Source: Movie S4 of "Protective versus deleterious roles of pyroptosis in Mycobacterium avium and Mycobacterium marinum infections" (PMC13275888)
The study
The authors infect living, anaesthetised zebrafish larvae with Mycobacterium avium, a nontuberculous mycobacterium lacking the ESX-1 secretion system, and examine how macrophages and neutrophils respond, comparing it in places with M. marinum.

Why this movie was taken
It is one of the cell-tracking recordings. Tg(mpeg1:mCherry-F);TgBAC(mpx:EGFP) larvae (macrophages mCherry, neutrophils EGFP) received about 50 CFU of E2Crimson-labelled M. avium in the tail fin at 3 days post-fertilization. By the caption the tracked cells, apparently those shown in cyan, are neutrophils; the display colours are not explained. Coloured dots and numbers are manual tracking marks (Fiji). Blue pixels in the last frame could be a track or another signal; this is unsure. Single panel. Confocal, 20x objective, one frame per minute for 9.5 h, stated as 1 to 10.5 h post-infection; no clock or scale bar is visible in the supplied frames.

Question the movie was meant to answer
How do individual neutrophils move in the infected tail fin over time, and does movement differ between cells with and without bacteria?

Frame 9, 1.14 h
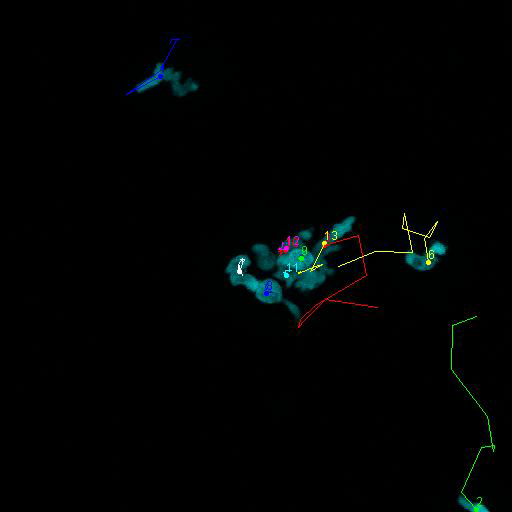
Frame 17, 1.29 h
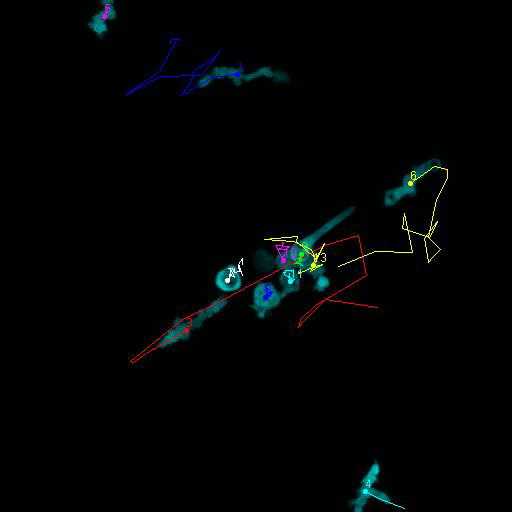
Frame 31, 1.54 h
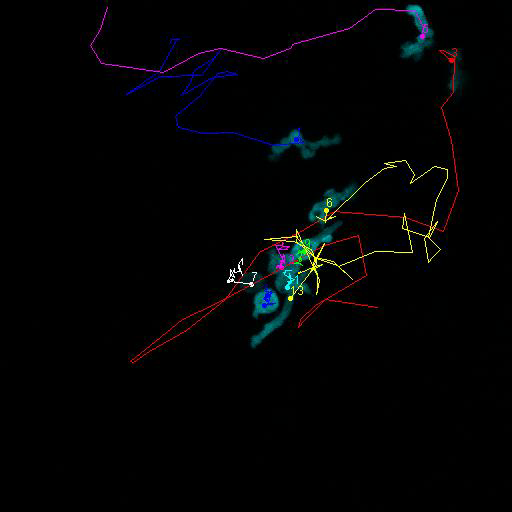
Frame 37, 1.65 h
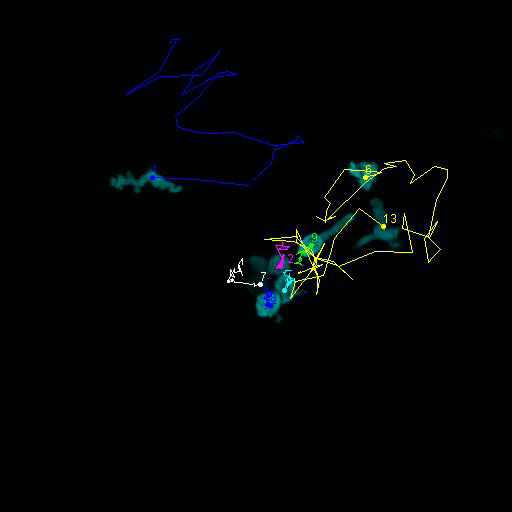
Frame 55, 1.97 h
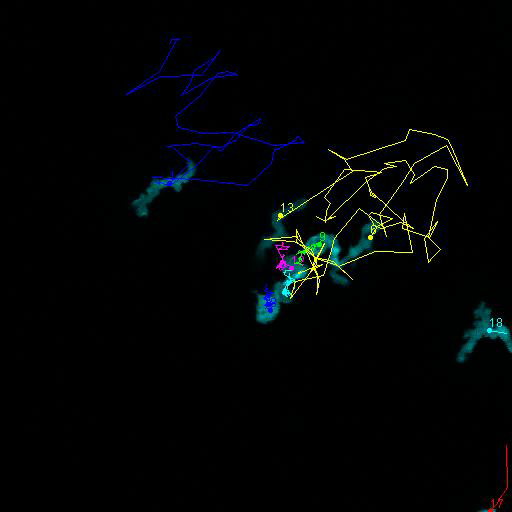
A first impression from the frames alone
Different neutrophils hours apart run, reverse and stretch along one common axis through the core. The notes treat retracing cell by cell. Across the movie the orientations agree. Cell 3 runs out on one side of the core and comes back along nearly the same line (1.27-1.29 h). Cell 21 does so on a nearly parallel, neighbouring line about two hours later (3.2-3.4 h). Cell 14 stretches into a long thread with a similar tilt at 4.80 h, then makes an out-and-back run on that side at 6.65-6.96 h. Cell 1's early zigzag, its elongation at 2.30 h, the straight process beside 9 at 1.29 h and 14's excursion on the opposite side near 7.5 h share a similar tilt. A fixed oriented structure would explain why cells that never met use similar lanes and why reversals follow the outward line. The larval fin fold contains aligned collagenous fibres (actinotrichia), so contact guidance is a candidate that needs no call-back signal. Some runs (5, 18, 23) do not follow this axis, so guidance would be partial or local. The fibres are not imaged.

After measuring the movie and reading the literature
Some neutrophils share one tilted track beside infection
On the fin-edge side of a small infection in one fish larva, 7 of 10 immune cells lay close to one tilted direction, and four of them ran along it hours apart, but cells on the body side moved in all directions and what sets the direction was not tested.

What would decide this could not be run: no fibres were imaged, there is no second larva, and no PBS movie is supplied. What follows is one animal.

A larval fin fold is a thin sheet stiffened by collagen rods (actinotrichia) that run from body to fin edge and guide mesenchymal cells (PMC13120675). The first reader proposed that neutrophils around a small M. avium focus follow such an axis on both sides. I segmented every neutrophil outside the core with the drawn tracks masked.

The named examples are real: cells 1, 3, 14 and 21 tilt at 34-38 degrees in the frames checked. All elongated bodies together favour 36 degrees (R 0.36), more than they favour the direction of the core (R 0.11). With approximate cells as units the body axis holds (26 units, p=0.0007), also without the named cells (21 units, p=0.012). Held-out steps do not reach significance (p=0.07), and for steps the advantage over the radial model has an interval that includes zero.

The axis belongs to one side. Left of the core, 7 of 10 units lie within 25 degrees of 38 degrees, and 3 do not. The four named cells all agree, but only 3 of the 6 others, and only 2 of 5 late ones. Left steps are split evenly between the two senses, 64 and 69. Right of the core there is no axis (R 0.04). The right-hand examples were a selection; the process beside cell 9 lies on average at 160 degrees.

The left is the distal side: a dark fin margin appears at lower left and no cell touches the left image edge. Yet the edge normal is about 20 degrees, not 38, so fibres strictly perpendicular to the edge fit poorly. A row of probable bacteria lies at 11-25 degrees. Macrophages do not align.

A fixed structure that guides some distal neutrophils both ways is my leading reading (about 50%, inferred); actinotrichia specifically about 30%. Habits of a few cells and body-to-margin commuting remain serious rivals.

S1 and S3 are the same larva and S2 very probably is, so nothing replicates this; overlay-free S1 and S2 show a left-side tilt of 27 and 48 degrees.

The paper uses the tracks for velocity. Figs 1 and 2, the text passages and supplementary legends give no angles; the pictures of Figs S2 and S3 were not seen. Physical steering of zebrafish neutrophils (PMC12889812) and ridge guidance in vitro (PMC9092214) are known. What is left is a modest, unreplicated new case.

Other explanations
1. Habit or selection of a few cells, about 20%. For: cells 1 and 14 give most left blobs, 3 of 6 unnamed left units agree. Against: body hold-out over the whole field p=0.012.
2. Body-to-margin commuting under a large-scale chemical gradient, about 18%. For: axis on the distal side. Against: no net polarity (147 versus 142 steps). A gradient was not measured.
3. Radial runs to the core, about 5% as a full account. For: lower-left runs are near-radial (13 deg off, R 0.86). Against: upper-left and lower-right fragments keep the tilt; pooled radial body R 0.04-0.13.
4. Needle path or bacterial deposit, about 5%. A static row of probable bacteria lies at 11-25 deg from the core, not 38; needle path unknown.
5. Artefact, about 2%: overlays masked, overlay-free S1/S2 tilt the same way on the left, static spots do not drift; scaling or scan smear would favour x or y.
Within 'fixed structure', actinotrichia, aligned mesenchyme, nerves or epithelial confinement cannot be separated.

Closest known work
Nearest opened: PMC13120675: actinotrichia are parallel proximodistal arrays, mesenchyme migrates along them elongated and in rows, disorganised in and1/and2 mutants. Same: fin fold, aligned cells. Differs: leukocytes not treated in passages read, fibres shown there and not here.
PMC12889812 (opened, preprint): zebrafish larval neutrophils steered physically by epithelial cells; a matrix-rich sub-epithelial layer is faster. Same cell; no common axis in passages read.
PMC9092214 (opened): neutrophil-like cells guided both ways by nanoridges in vitro.
PMC5790375 (opened) and PMC6602581 (opened): SHG fibre angles in larval fin wounds; no run angles in passages read.
PMC8484481 (opened): collagen guides endothelium.
PMC5805328, PMC7917198, PMC7604347: listing only, not opened.
Left as new: a shared, two-way, non-radial axis of neutrophils distal to an infection focus, in one larva, cause unknown.

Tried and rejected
Radial-only model: rejected. Shared axis on both sides: right side null. Fin-edge normal: gradient fit 10 deg (pulled by bright blobs), half-level fit 20 deg (nominal CI 18.6-21.6), neither equals 38; brightness gradient points 2 deg. Bacterial row: 11-25 deg. Macrophages: no alignment above radial, noisy mask. Net polarity: none. All-field pair correlation: C 0.04-0.08, 0-30 px p=0.22. Short steps 6-12 px: R 0.02. Cell 9's process: 160 deg, R 0.39, mean against the axis; cells 6/13: R 0.15. Cell units were merged by hand. Six literature searches after the first two found no report of neutrophils following fin fibres.

